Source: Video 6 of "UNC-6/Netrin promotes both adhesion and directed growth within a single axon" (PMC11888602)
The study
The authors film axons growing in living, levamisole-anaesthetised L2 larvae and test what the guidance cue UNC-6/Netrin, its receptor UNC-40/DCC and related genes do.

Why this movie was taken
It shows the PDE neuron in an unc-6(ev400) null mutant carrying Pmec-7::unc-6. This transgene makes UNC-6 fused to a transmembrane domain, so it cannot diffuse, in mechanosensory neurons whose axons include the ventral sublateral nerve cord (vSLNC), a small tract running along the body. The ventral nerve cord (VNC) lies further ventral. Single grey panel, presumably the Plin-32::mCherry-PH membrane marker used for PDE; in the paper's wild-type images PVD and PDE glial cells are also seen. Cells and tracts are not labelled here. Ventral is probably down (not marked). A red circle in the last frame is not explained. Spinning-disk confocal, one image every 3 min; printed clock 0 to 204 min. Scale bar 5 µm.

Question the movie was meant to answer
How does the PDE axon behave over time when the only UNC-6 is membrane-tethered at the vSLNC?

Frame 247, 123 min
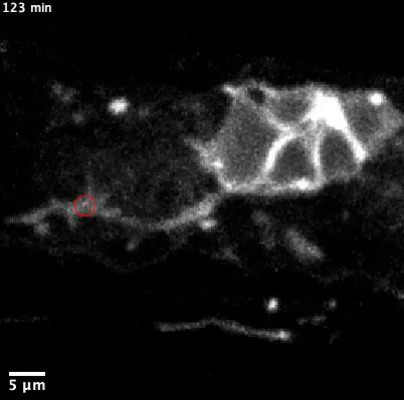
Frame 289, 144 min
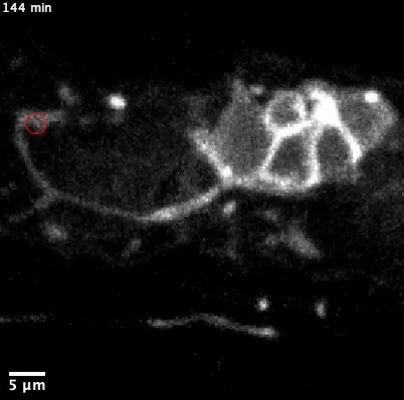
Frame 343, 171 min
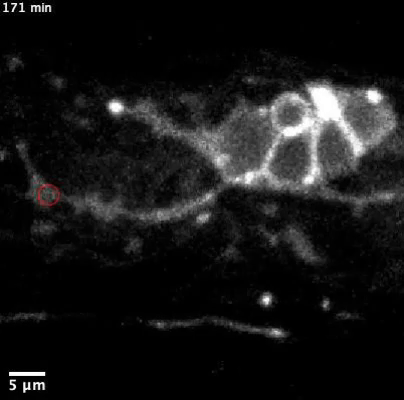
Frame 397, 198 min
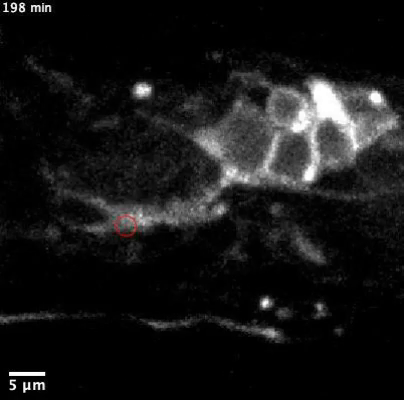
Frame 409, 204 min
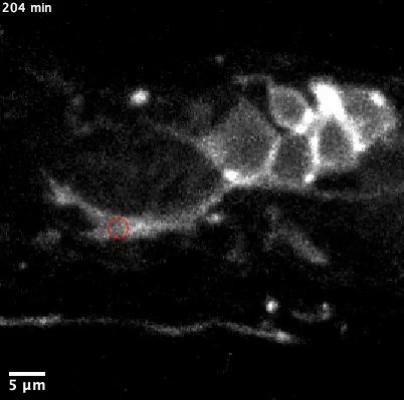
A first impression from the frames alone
Swollen membrane travels backward along the shaft and becomes a new growth cone near the cell body, while the old distal arm persists. Seen: a broadening lies behind the bend at 162 min, further back at 171-174 min, mid-shaft by 180 min, and forms a sheet reaching the shaft granule by 183-186 min. It covers roughly 10-12 µm in about 20 min (rough estimate). The distal arm stays as a thin strand. The sheet then forks and sends membrane outward again, and by 204 min the old dorsal arm carries a swelling. Established: growth cones usually advance at the tip, and retraction usually shortens the shaft. Inference: protrusive machinery or membrane may move back along the shaft without loss of the arm, as a retrograde wave or a relocated growth cone, giving the neuron a second try from an earlier point. Without diffusible UNC-6, nothing may hold the protrusive site at the tip. This differs from simple retraction and may explain how abandoned arms are reused.

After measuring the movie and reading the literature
Growth-cone membrane retreats while its old arm stays
In one worm lacking diffusible netrin, the broad exploring membrane of a growing nerve fibre moved about 12 µm back toward the cell bodies while the thin arm it had built stayed in place; a broad front then formed near the cells, but that front may belong to a second nerve fibre.

The growth cone of an axon normally sits at its tip, and a retreat usually shortens the process. In this one animal, whose only UNC-6 is tethered to touch-neuron axons, the two come apart for a while. Between 162 and 174 min the broad, ruffling membrane on the presumed PDE axon shifts from about 28 to about 16 µm from the base, near 1 µm/min, while the arm stays as a thin strand about 30 µm long until about 189 min. Registered shifts are small, and arm and granules remain visible, so drift is rejected and focus loss is unlikely.

The first reader's stronger claim, that this same swelling becomes the new growth cone, cannot be tested here because nothing labels PDE alone, and several measurements speak against it. The shaft nearest the cells was already thick and ended abruptly at 11-12 µm from 159 min. The sheet of 183 min ends at nearly the same place, and the authors' circle jumps about 9 µm to it in one interval. Proximal signal begins to rise at 177 min while distal signal is also rising, so timing does not fit a simple transfer. Double humps at 162 and 171 min argue against one smoothly travelling body. The paper states that the PVD axon follows PDE's, and PVD lies in the labelled cluster. I put a restart in one neuron at about 45% and two axons at about 40%.

One of five other movies gives a smoother parallel. In Video 8 a 27-43 µm² lamella moves from 15.0 to 2.5 µm from the base in 21 min while the shaft keeps its length; tip signal drops, then returns. The lamella sits partly on a dorsal branch and finally merges with the cluster, and the authors kept their circle at the cord, so identity is again open. By eye there was no clear case in Videos 1, 2, 5 or 7. That makes 2 of 7 animals. The negatives include an unc-6 null and another tethered animal, so dependence on diffusible UNC-6 is unsupported.

The paper reports retraction and repeated probing, and its circle probably tracks this retreat, but the passages and figures read do not mention the persisting arm or the proximal restart. The nearest known result is retrograde actin blobs at about 1.4 µm/min in fly dendrites, which stall at future branch points; retrograde waves also leave growth cones of drug-treated cultured neurons. This is best called a new case of a known kind. PDE-only labelling with an actin marker, at 15-30 s intervals with z-stacks, would decide it.

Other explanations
1. Two axons (about 40%): PDE's growth cone retreats, and the sheet at 177-204 min is a follower growth cone, most likely PVD. For: the paper says PVD's axon follows PDE's and PVD lies in the labelled cluster; the thick segment has an abrupt end at 11-12 µm from 159 min; proximal signal rises before distal falls, and total reaches 4.0k by 201 min; the two-pronged front fits two processes. Against: over 162-192 the net distal loss and proximal gain roughly balance (1374 and 1076).
2. Independent shaft protrusions that come and go (about 12%): for, double humps at 162 and 171 and the outward step to 174. Against, the overall retreat of distal signal.
3. Focus, tilt or drift (about 3%): against, arm and granules stay visible and registered shifts are small. No z-stack, so not excluded.
4. Ordinary retraction: the growth-cone part is retraction as the paper uses the word; what differs is that the arm does not shorten in step.

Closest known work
Nearest: PMC6168249 (passages read). Actin blobs in fly sensory dendrites in vivo move both ways, 47% retrograde at about 1.4 µm/min, average 3.1 µm long, and stall at future branch sites. Same: retrograde direction, similar speed, later outgrowth. Left as new: a growth-cone-sized membrane retreat in a worm axon with the arm persisting, in 2 animals, without an actin marker.
PMC13538037 (passages read): retrograde actin waves leave growth cones toward the soma when ARP2/3 is inhibited at the soma of cultured neurons (14 of 25). Differs: drug, culture, mammal.
PMC4805541 and PMC5741660 (passages read): growth-cone-like actin waves move from soma to tip in culture; the first reports shaft widening. Opposite direction.
PMC3863414 (passages read): HSN neurites extend in different directions, others disappear, UNC-40::GFP at outgrowth sites. No retreat along a persisting arm in the passages read.
PMC11888602 (source, passages read): retraction and re-probing, without this detail.

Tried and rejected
Width kymograph: shows the proximal zone widening but is too noisy distally; replaced by a fixed ribbon. Drift, splicing and the circle overlay as causes: rejected by registration, frame differences and masking. Smooth uniform travel from 162 to 183 min: rejected (double humps, jump). Simple transfer of distal membrane to the proximal sheet: not supported in timing. A netrin-specific cause: not supported by the movies viewed. Needed but not done: a two-fibre cross-section test, dating the proximal step before 159 min beyond the kymograph, kymographs of Videos 1, 2, 5 and 7. Cannot be done with these data: cell identity and actin. Videos 3, 4, 9 and 10 were not opened (limit of 5).

